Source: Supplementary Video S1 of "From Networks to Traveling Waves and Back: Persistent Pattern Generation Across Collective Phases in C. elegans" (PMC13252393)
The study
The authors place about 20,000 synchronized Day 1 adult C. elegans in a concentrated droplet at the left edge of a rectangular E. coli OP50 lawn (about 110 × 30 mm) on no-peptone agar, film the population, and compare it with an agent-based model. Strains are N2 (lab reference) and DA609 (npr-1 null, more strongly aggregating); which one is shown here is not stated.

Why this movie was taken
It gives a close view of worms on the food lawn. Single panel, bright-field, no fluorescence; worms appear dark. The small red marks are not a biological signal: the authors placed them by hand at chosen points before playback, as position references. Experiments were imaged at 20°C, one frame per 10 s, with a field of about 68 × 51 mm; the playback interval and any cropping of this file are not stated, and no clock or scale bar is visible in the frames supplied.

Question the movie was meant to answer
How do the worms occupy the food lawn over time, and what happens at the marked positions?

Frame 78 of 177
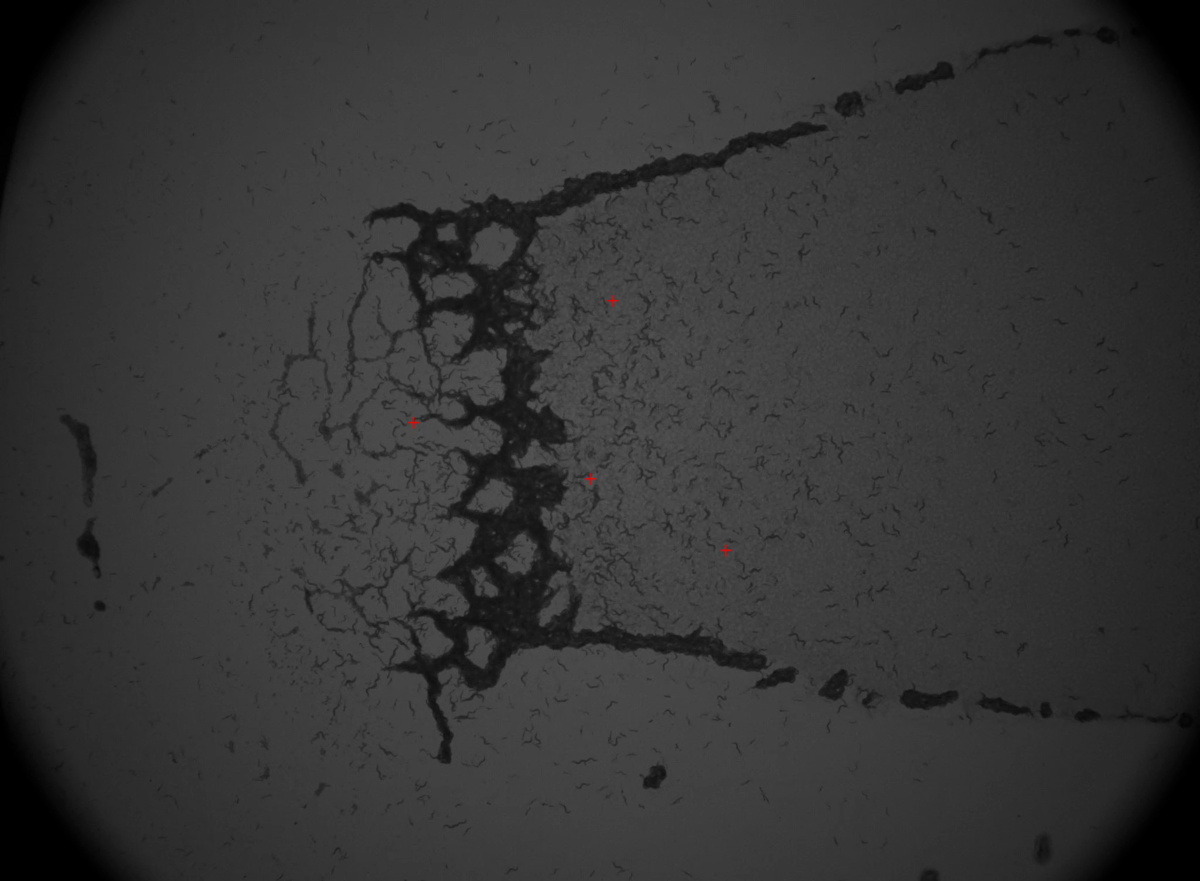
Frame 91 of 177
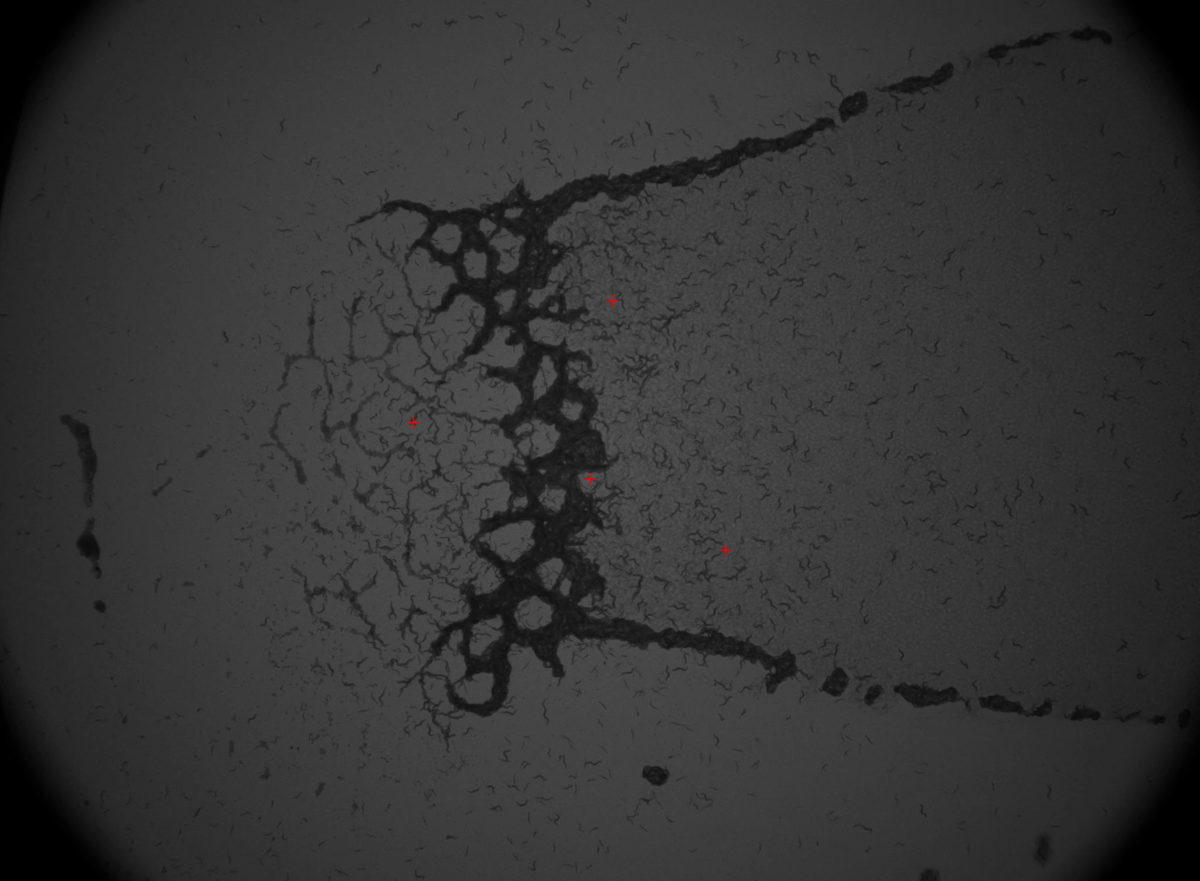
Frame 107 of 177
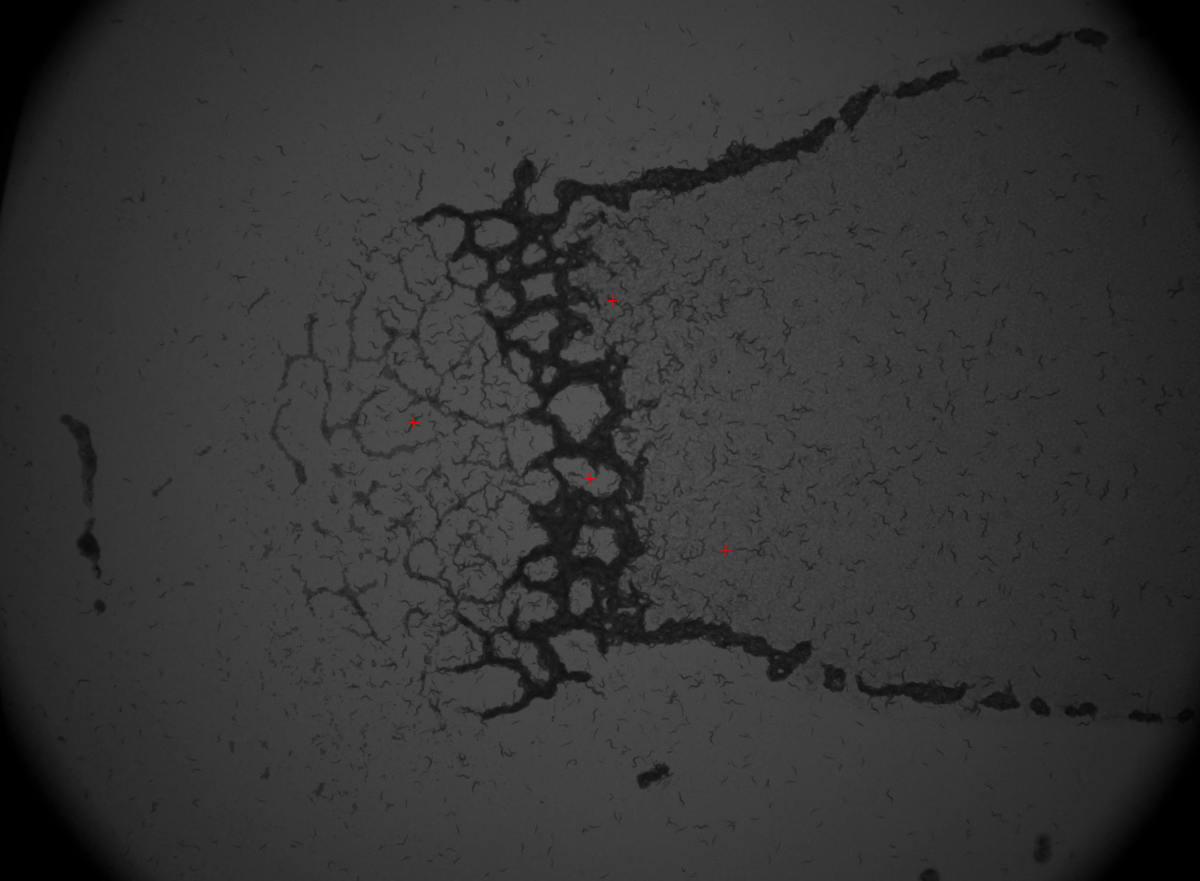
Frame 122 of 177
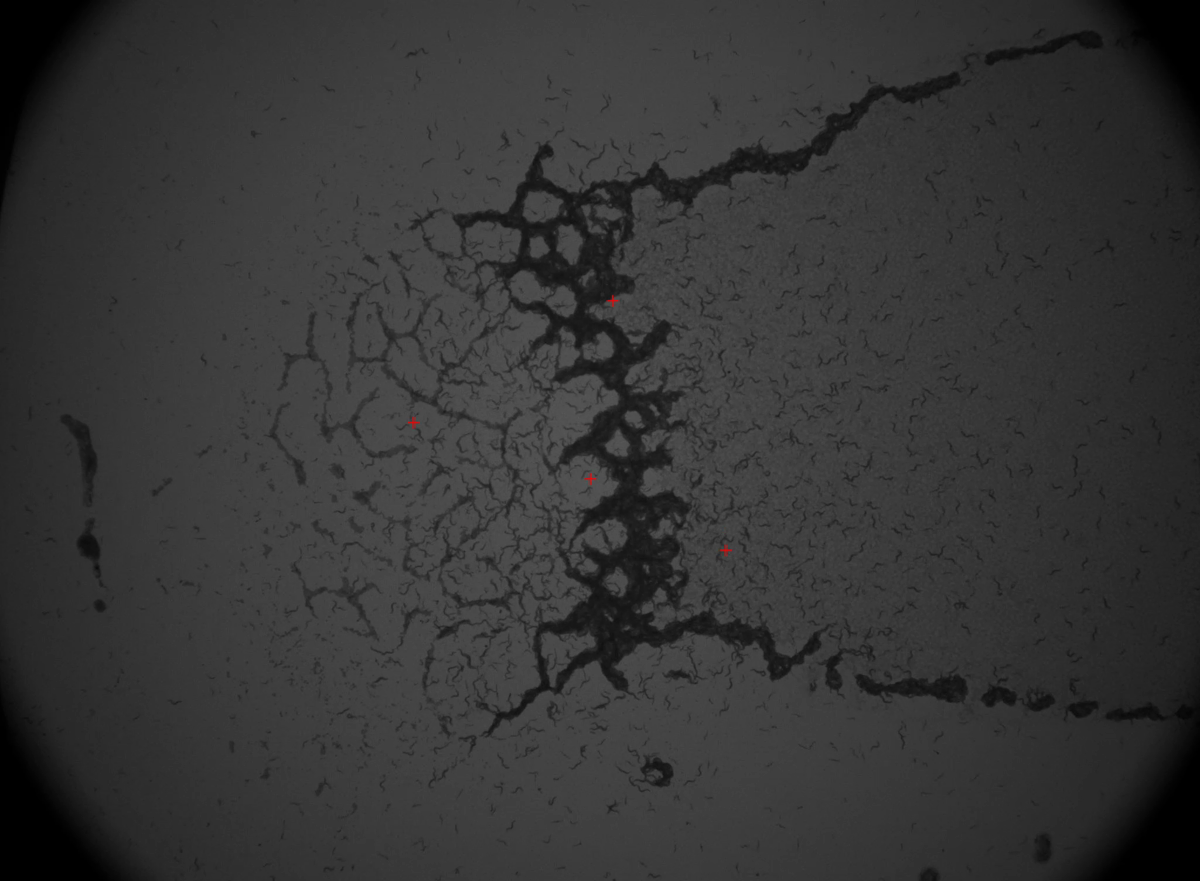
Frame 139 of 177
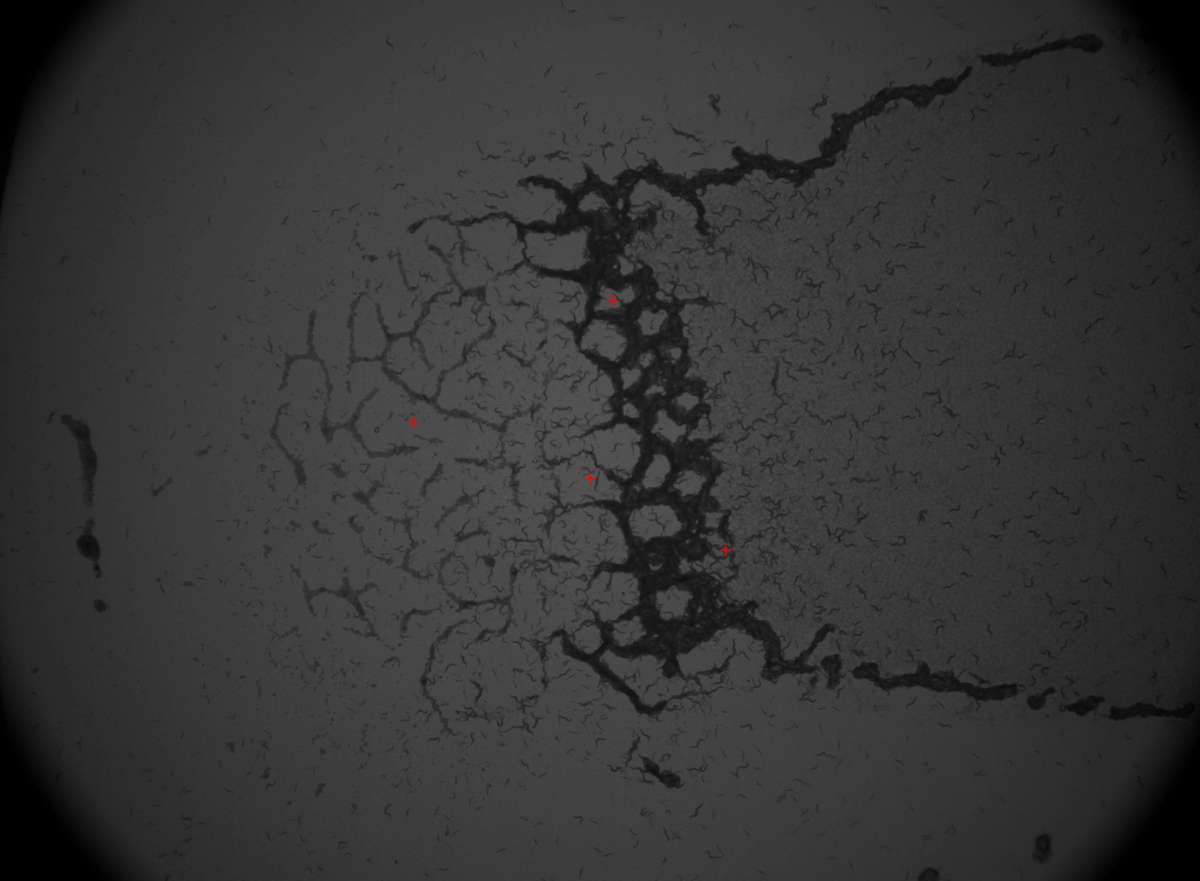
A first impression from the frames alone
The travelling aggregate leaves a fixed imprint of its former network. Seen: pale, smooth arcs and branched strands keep the same shape and place for about a hundred frames, while single worms crawl among them. New ones are added as the band moves on. One long strand running toward the band near the nearest mark appears as a chain by about frames 111-121 and is still recognisable at 177. They follow the last rear walls and spurs, not every place the band covered. Inference: worms that stayed longest in one wall left material there, such as eggs, moulted or dead bodies, compacted bacteria or grooves in the agar. Quiescent worms are also possible. Gravid Day 1 adults lay eggs, and laying drops without food (established knowledge), so a swarm could pattern where its offspring hatch.

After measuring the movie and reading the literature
Worm swarm leaves a fixed network behind it
In two of three filmed worm bands, a dense band of C. elegans crossing a food lawn left a branched network of motionless strands on the eaten ground, in the one movie measured in detail mostly where the band's last rear walls stood; what the strands are made of (eggs, residue, grooves or resting worms) cannot be told at this resolution.

What the strands are made of was not tested and cannot be from these files. What is seen is this: behind the travelling band in S1 the eaten lawn carries a branched network that stays put. The image does not drift, strands shift by no more than 0.05 px over frames 100-160, and the pattern around the nearest mark already correlates 0.87 with its late form at frame 75. Two windows nearer the band settle later, in the order the band leaves them. Strands reach about 0.72 of background brightness, paler than walking worms, and the oldest flicker hardly more than empty ground. Newer strands still vary, as worms cross or occupy them. The older ones are not bundles of exchanging worms.

The first reader's account of where they form is half right. In the ten frames around departure, wall contact on strands far exceeds that of shifted copies of the mask (z 7.4); total earlier residence is weak (z 2.1, within the shifted range). So strands record the trailing edge rather than the longest-lived walls. Nor is all of it there when the band leaves: in three of three areas static dark area roughly doubles afterwards (total darkness 1.5-2.1 times), while strands already present keep constant brightness. Crops show chains of stragglers along young strands, which later empty. That stragglers add the material is inferred.

Two of three real-worm recordings show strands. The N2 panel of S2 has them; the DA609 panel has almost none behind its wave (12% against 0.2% of area). One trial each supports no strain rule. The N2 strands there grow little and are dark enough that some could be resting worms.

Eggs are my leading guess (about 0.4): Day 1 adults lay several per hour, and about 55 mm2 of strand is within what the population could lay (inference). Against it, late growth looks too large for the few stragglers, and DA609 should lay as well. Swept debris, heaped bacteria, grooves or still worms remain open; 57 um pixels cannot resolve one egg.

I found no report of this in the source text, Figs 1 and 3 or Supplementary Fig. S1; Figs 2 and 4 and S2-S4 were not opened. Its 'imprint' is a projection of worm occupancy, said to be invisible in single frames. Nearest in print is the 'worm web' of starved worms on proteinaceous material, taking about a week. What is left as new is a fixed network left behind a moving feeding band within one movie, subject to a limited search.

Decisive test: high magnification after the band passes, and sterile adults.

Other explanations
The material options overlap, so their chances are not exclusive.
1) Compacted bacteria or grooves from repeated traffic (about 0.25). For: added area while stragglers crawl along strands; Demir et al. saw a worm heap bacteria beside its trench. Against: blobs and broad uniform patches, not groove-like by eye; darker than the uneaten lawn by eye. Not tested directly.
2) Shed or secreted material: cuticle, mucus, corpses (about 0.15). For: starved worms build webs on proteinaceous material. Against: that takes about 5-7 days and mixed ages.
3) Quiescent or resting worms (about 0.2). For: young strands contain chains of live worms, some pixels are worm-dark, S2a strands are dark. Against: most S1 strands are paler than a walking worm, older ones flicker like bare ground.
4) Live trails constantly rebuilt: rejected for older strands by no drift and low flicker.
5) Compression or display ghost: unlikely; added area over tens of frames with constant contrast of existing strands, and absence in the DA609 panel of the same file as the N2 panel.

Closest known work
Nearest: PMC12757804 (opened): starved C. elegans make lasting web-like structures on a proteinaceous, attractive substance. Same: branched, stable, material scaffold. Differs: 100-200 mixed-stage worms over about 7 days; animals sit on the web; not shed behind a feeding front. Left as new: a fixed branched network left within one movie behind a moving feeding band, matched to its last rear walls.
PMC7202895 (keyword passages): swarming on food; a single worm heaps bacteria around its trench; no left-behind network in those passages.
PMC6379388 (keyword passages): dynamical networks of live bundles; no deposit found.
PMC6522220 (keyword passages): aggregation and swarming; no residue or egg pattern found.
PMC13252393 (source): occupancy imprint only.
PMC12665682 (review of collective behaviour): listed, not opened.

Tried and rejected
Residence time as the cause: weak beside late-wall contact (z 2.1 versus 7.4; AUC about 0.5-0.65). The first AUC run included the strand's own darkness, so its last-dark AUC of about 0.88 is circular and not used. Apparent darkening of end-defined strands (0.83 to 0.75) is partly selection, since forward-defined strands stay constant. Gaps brighten slightly as strands gain area (0.990 to 0.994), so part of the growth may be sweeping rather than new material. S2a shows only weak growth. Speck counts as an egg-laying rate: specks accumulate, but the detector also fires on uneaten lawn (persistence 0.0-0.35) and DA609 specks show no clear rise, so no rate is claimed. Attraction to strands: occupancy 3-6 px away is up to about twice that far away just after departure, then equal; no attraction claimed. One run failed on memory and another stopped part-way.

